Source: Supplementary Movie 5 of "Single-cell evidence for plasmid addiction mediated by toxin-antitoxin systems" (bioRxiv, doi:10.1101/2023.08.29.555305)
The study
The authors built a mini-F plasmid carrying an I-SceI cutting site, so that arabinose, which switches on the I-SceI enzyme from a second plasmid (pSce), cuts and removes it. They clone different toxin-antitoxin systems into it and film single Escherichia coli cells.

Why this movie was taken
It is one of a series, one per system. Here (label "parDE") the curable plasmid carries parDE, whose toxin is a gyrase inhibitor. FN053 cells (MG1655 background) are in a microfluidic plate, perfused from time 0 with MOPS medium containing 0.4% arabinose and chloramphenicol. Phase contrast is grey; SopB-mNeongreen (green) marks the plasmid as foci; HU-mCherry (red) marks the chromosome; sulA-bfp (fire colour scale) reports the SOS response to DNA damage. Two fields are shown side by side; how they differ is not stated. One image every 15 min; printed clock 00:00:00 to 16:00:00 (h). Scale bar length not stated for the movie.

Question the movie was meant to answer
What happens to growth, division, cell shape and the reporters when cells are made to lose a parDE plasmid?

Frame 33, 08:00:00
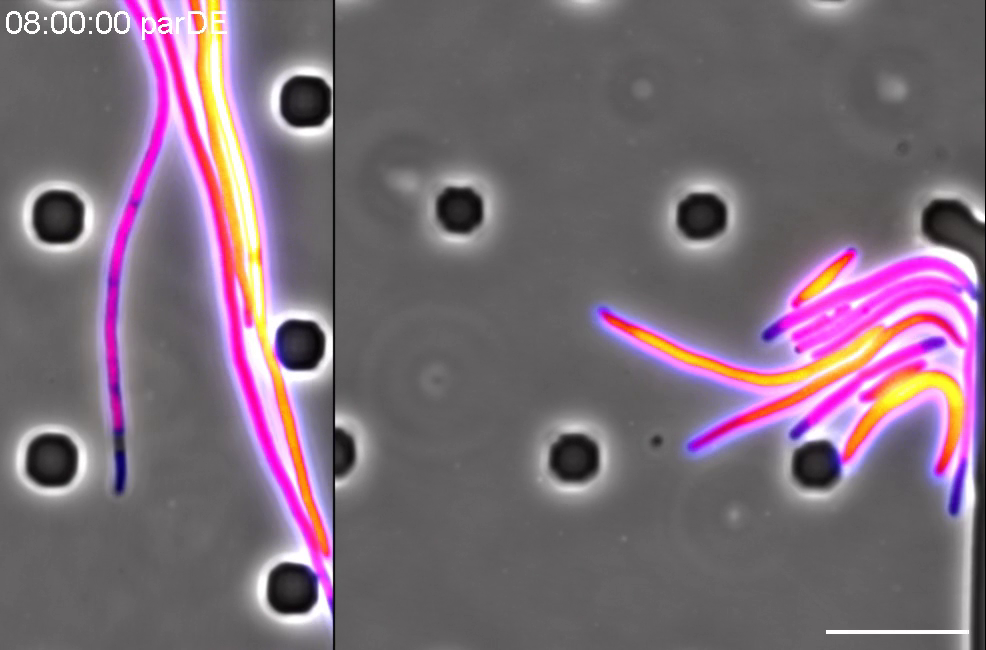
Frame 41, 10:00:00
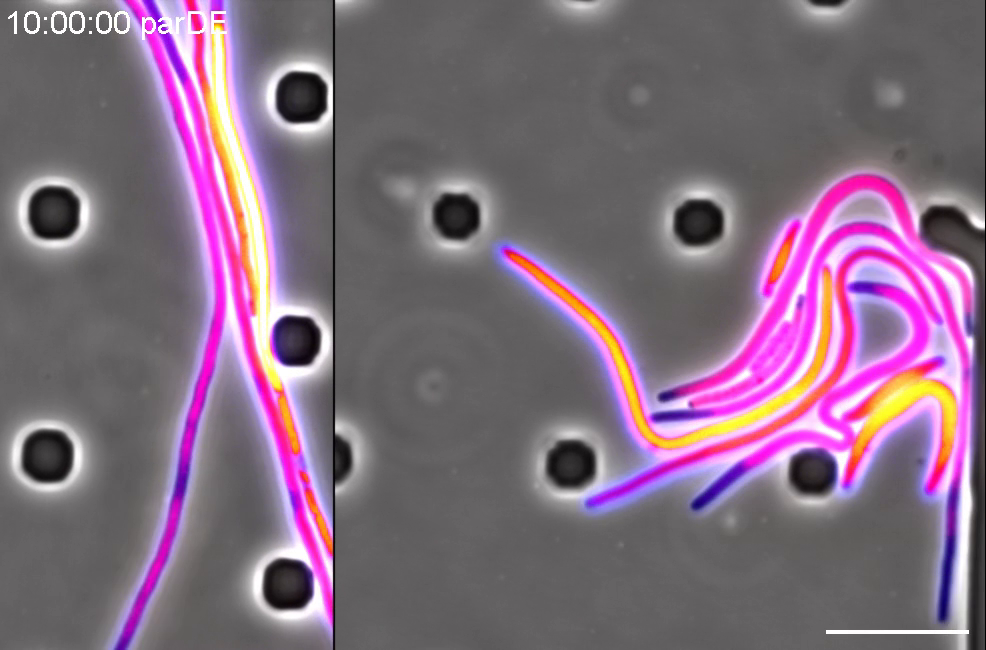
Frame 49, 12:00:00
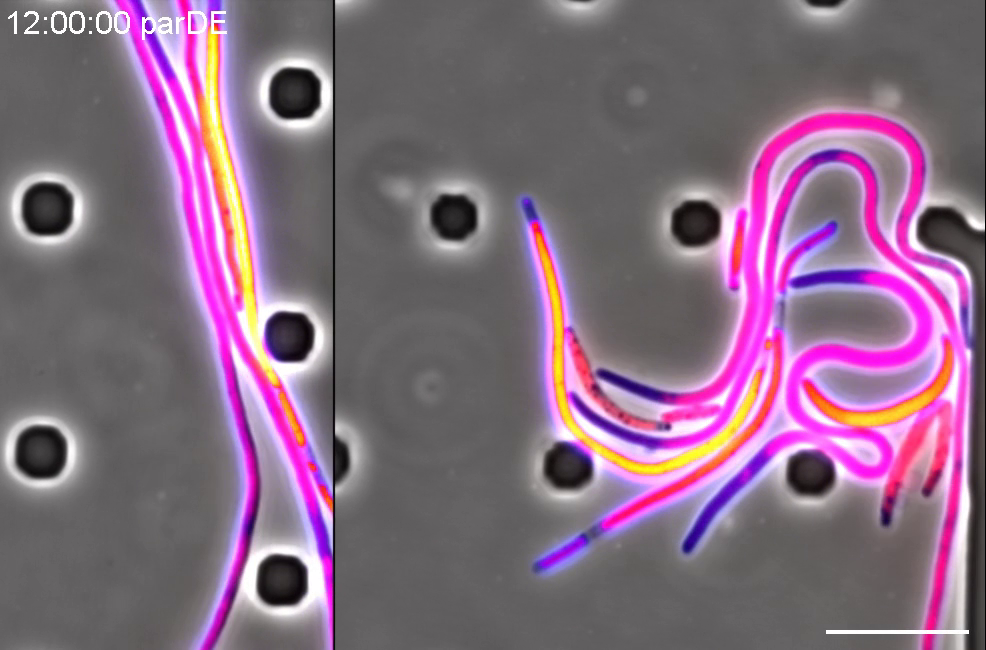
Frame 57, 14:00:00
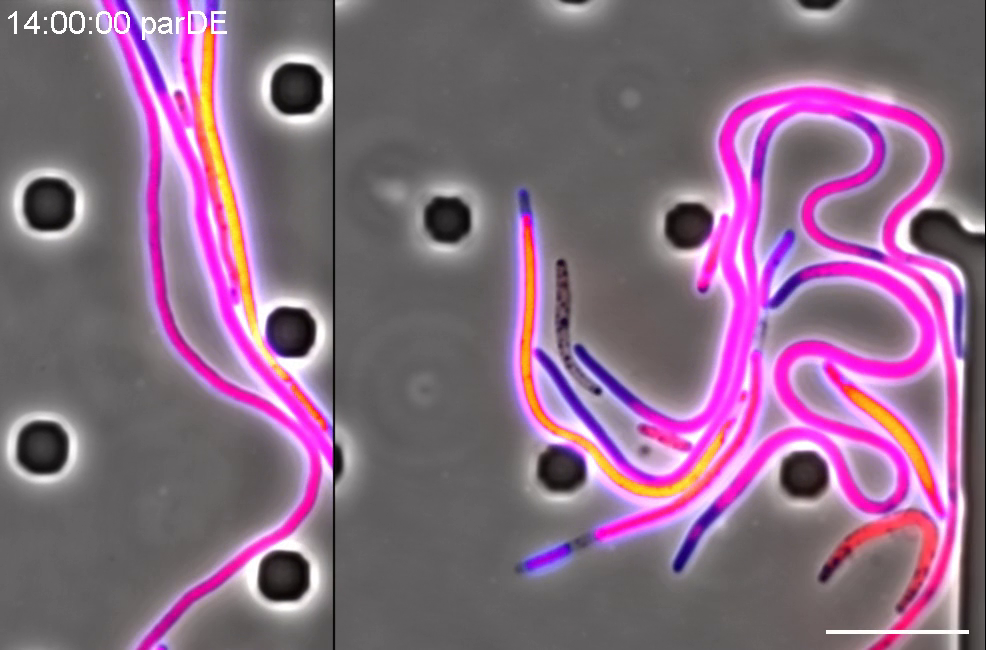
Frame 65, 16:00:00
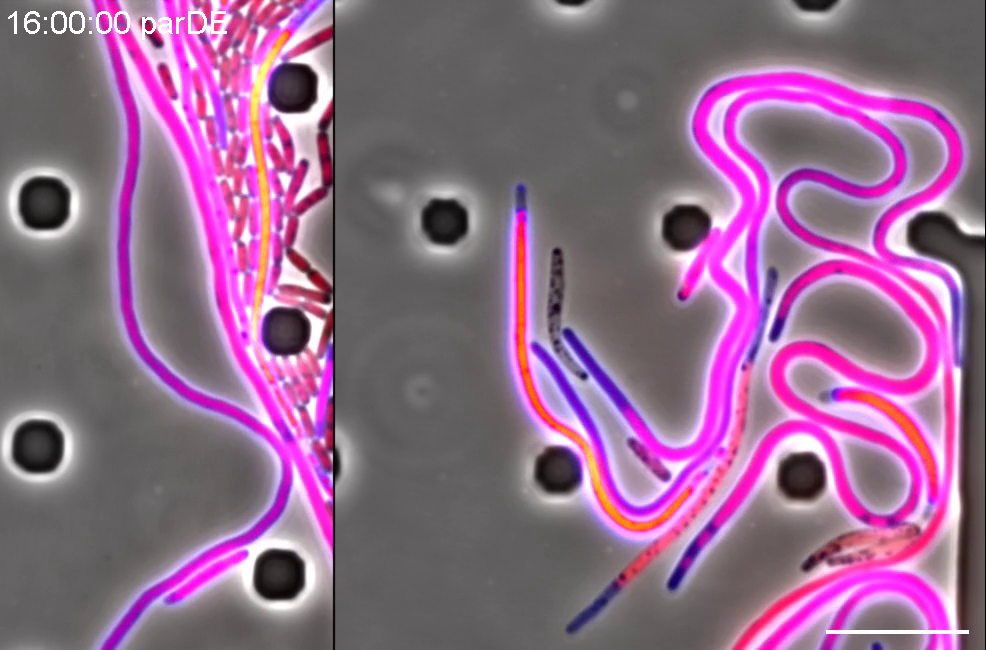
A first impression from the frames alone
Both cut-off ends of one filament stay smooth after the body dies, and re-expand and dim as it dies. By 10:30 this filament has an empty stretch (no HU-mCherry, no sulA-bfp, pale in phase) near both ends, with labelled, HU-poor cytoplasm beyond each. Both gaps last about four hours. Between 14:30 and 15:00 the body turns granular and loses sulA-bfp. Over the same interval the lower gap closes, the upper gap is taken up by a longer, darker piece, and both end pieces dim but stay smooth with sharp borders to the dead body. The notes describe this mainly for the free end; the matching response at two ends a filament-length apart is the striking part. Inference: each end is sealed by its own membrane but shares wall and periplasm with the body, so loss of body turgor or a change in periplasmic osmolarity lets both shrunken protoplasts swell and dilute their BFP. Alternatively, both ends became permeable in the same lysis. Sealed DNA-free compartments outlasting the body would be unusual in an SOS filament whose division should be blocked by SulA.

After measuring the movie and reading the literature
Shrunken filament ends refill and dim at death
In one long bacterium poisoned after losing its plasmid, the contents near both ends pulled away from the middle in the same 15 minutes, stayed apart for about four hours, and then spread out again and lost most of their blue signal in the same 15 minutes in which the middle died.

What could not be tested comes first. The movie has no membrane or permeability marker, frames are 15 min apart, and BFP is readable only through a colour scale. The complete sequence was seen in 1 filament of 1 movie, and in 0 of 4 other movies opened. Its mechanism is inferred.

The observation is mostly real. A moderately SOS-positive filament can be followed as one cell until 10:00. At 10:15 a narrow break appears near both ends in the same frame. In the clearer, lower gap BFP falls to near background while a grey outline remains. Over the next hours this gap widens from 19 to 31 px, the end piece shortens from 57 to 45 px, and its contents also leave the pole. Contents retracting inside a wall fit this better than a septum alone.

The end comes in two steps. At 14:30 the upper gap has closed and the lower has widened to 52 px: both fronts of the body moved about 30 px the same way. At 14:45 the body is granular, the lower gap is gone, and the lower piece is about 75 px long, close to its length when the gap formed. Both ends dim in that frame, so they are not shown to outlive the body. They are less granular than it, but their sharp red border is no proof of a membrane, because HU is bound to DNA.

Did the ends swell or leak? Integrated lower-piece signal drops from about 24,200 to 12,900 in one frame, then to 9,500 and 7,400, with a neighbouring end steady. That favours leakage. However, if the display had clipped about 27 index units, the first drop would be pure dilution; only the later, smaller decline would still argue for leakage. I therefore favour leakage at about 60%, not more.

Gaps with shrunken DNA-poor ends also occur at one end of two filaments in the ccdAB movie, another gyrase poison, without death. One other parDE filament retreats from both poles and survives to the end. A parDE filament that died without cut-off ends had granular ends, so smooth ends are not general.

Figure 5C of the preprint marks loss of cytosolic content at 16 h for parDE; neither it, Figure 3 nor the text searched gives this sequence. Fluoroquinolone-induced cytoplasmic shrinkage is known (PMC8055701, abstract only). This is best treated as a new case of a known kind. Membrane dye, propidium iodide and one-minute imaging would decide.

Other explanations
1. Osmotic re-swelling with intact end membranes (first reader's main idea), ~17%. For: length recovers, ends are less granular, and a clipped display floor of ~27 index units would make the first drop pure dilution. Against: signal keeps falling afterwards at nearly constant length while the neighbour is steady.

2. True septa cut off DNA-poor end cells and the gaps are separated or lysed envelopes, ~13%. For: a DNA-free tip cell really is pinched off in the ccdAB movie (frame 33). Against: gaps start narrow and widen, a second gap opens at the pole, and the upper gap is closed by the body moving into it. Septa plus later shrinkage is not excluded.

3. Different cells end to end, ~3%. Against: unbroken filament before 10:15 and same-frame onset.

4. Focus, bleaching or display-change artefact, ~2%. Against: steady neighbour end.

5. Medium osmolarity shift as the trigger of the gaps, ~5%. For: a neighbouring yellow filament shows an end gap one frame later (frame 43). Against: most filaments show none then, and others retract at different times.

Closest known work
Nearest paper actually opened: the source preprint (10.1101/2023.08.29.555305). Same: cytosolic content is lost in parDE plasmid-free cells. Left as new: the sequence of two end gaps, shrinkage, body sliding, refilling and dimming, in one filament.

Abstracts only, not opened (no calls left):
PMC8055701: fluoroquinolones, also gyrase poisons, and aminoglycosides cause cytoplasmic condensation through membrane damage and outflow. Same kind of shrinkage; drug rather than plasmid toxin; whether its figures show end gaps in filaments is unchecked.
PMC8386018: plasmolysis at cell tips in E. coli nlpI/mlaE mutants; same site, different cause.
PMC10410211: single ciprofloxacin filaments; abstract mentions no gaps.

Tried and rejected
- Simultaneous closure of both gaps: rejected; upper first, lower one frame later.
- Ends outlasting the body: not supported; they dim in the frame in which the body dies.
- Conservation of BFP on refilling: came out not conserved, but a clipped floor of ~27 index units would reverse this for the first step, so it is not decisive.
- Bleaching or rescaling: not supported; neighbour steady.
- 'Smooth ends' as a general feature: against it, the arch-shaped filament that died between frames 47 and 48 without cut-off ends had dark granular ends.
- Unusable measurements: automatic tip position (returned the strip edge), frame-44 length (truncated), frame-65 integral (axis off the cell), body BFP index after death (HU red), whole-length measurement of the upper piece (crowded by neighbours).
- No blind recount, and no exhaustive count of gaps over all filaments in this movie.

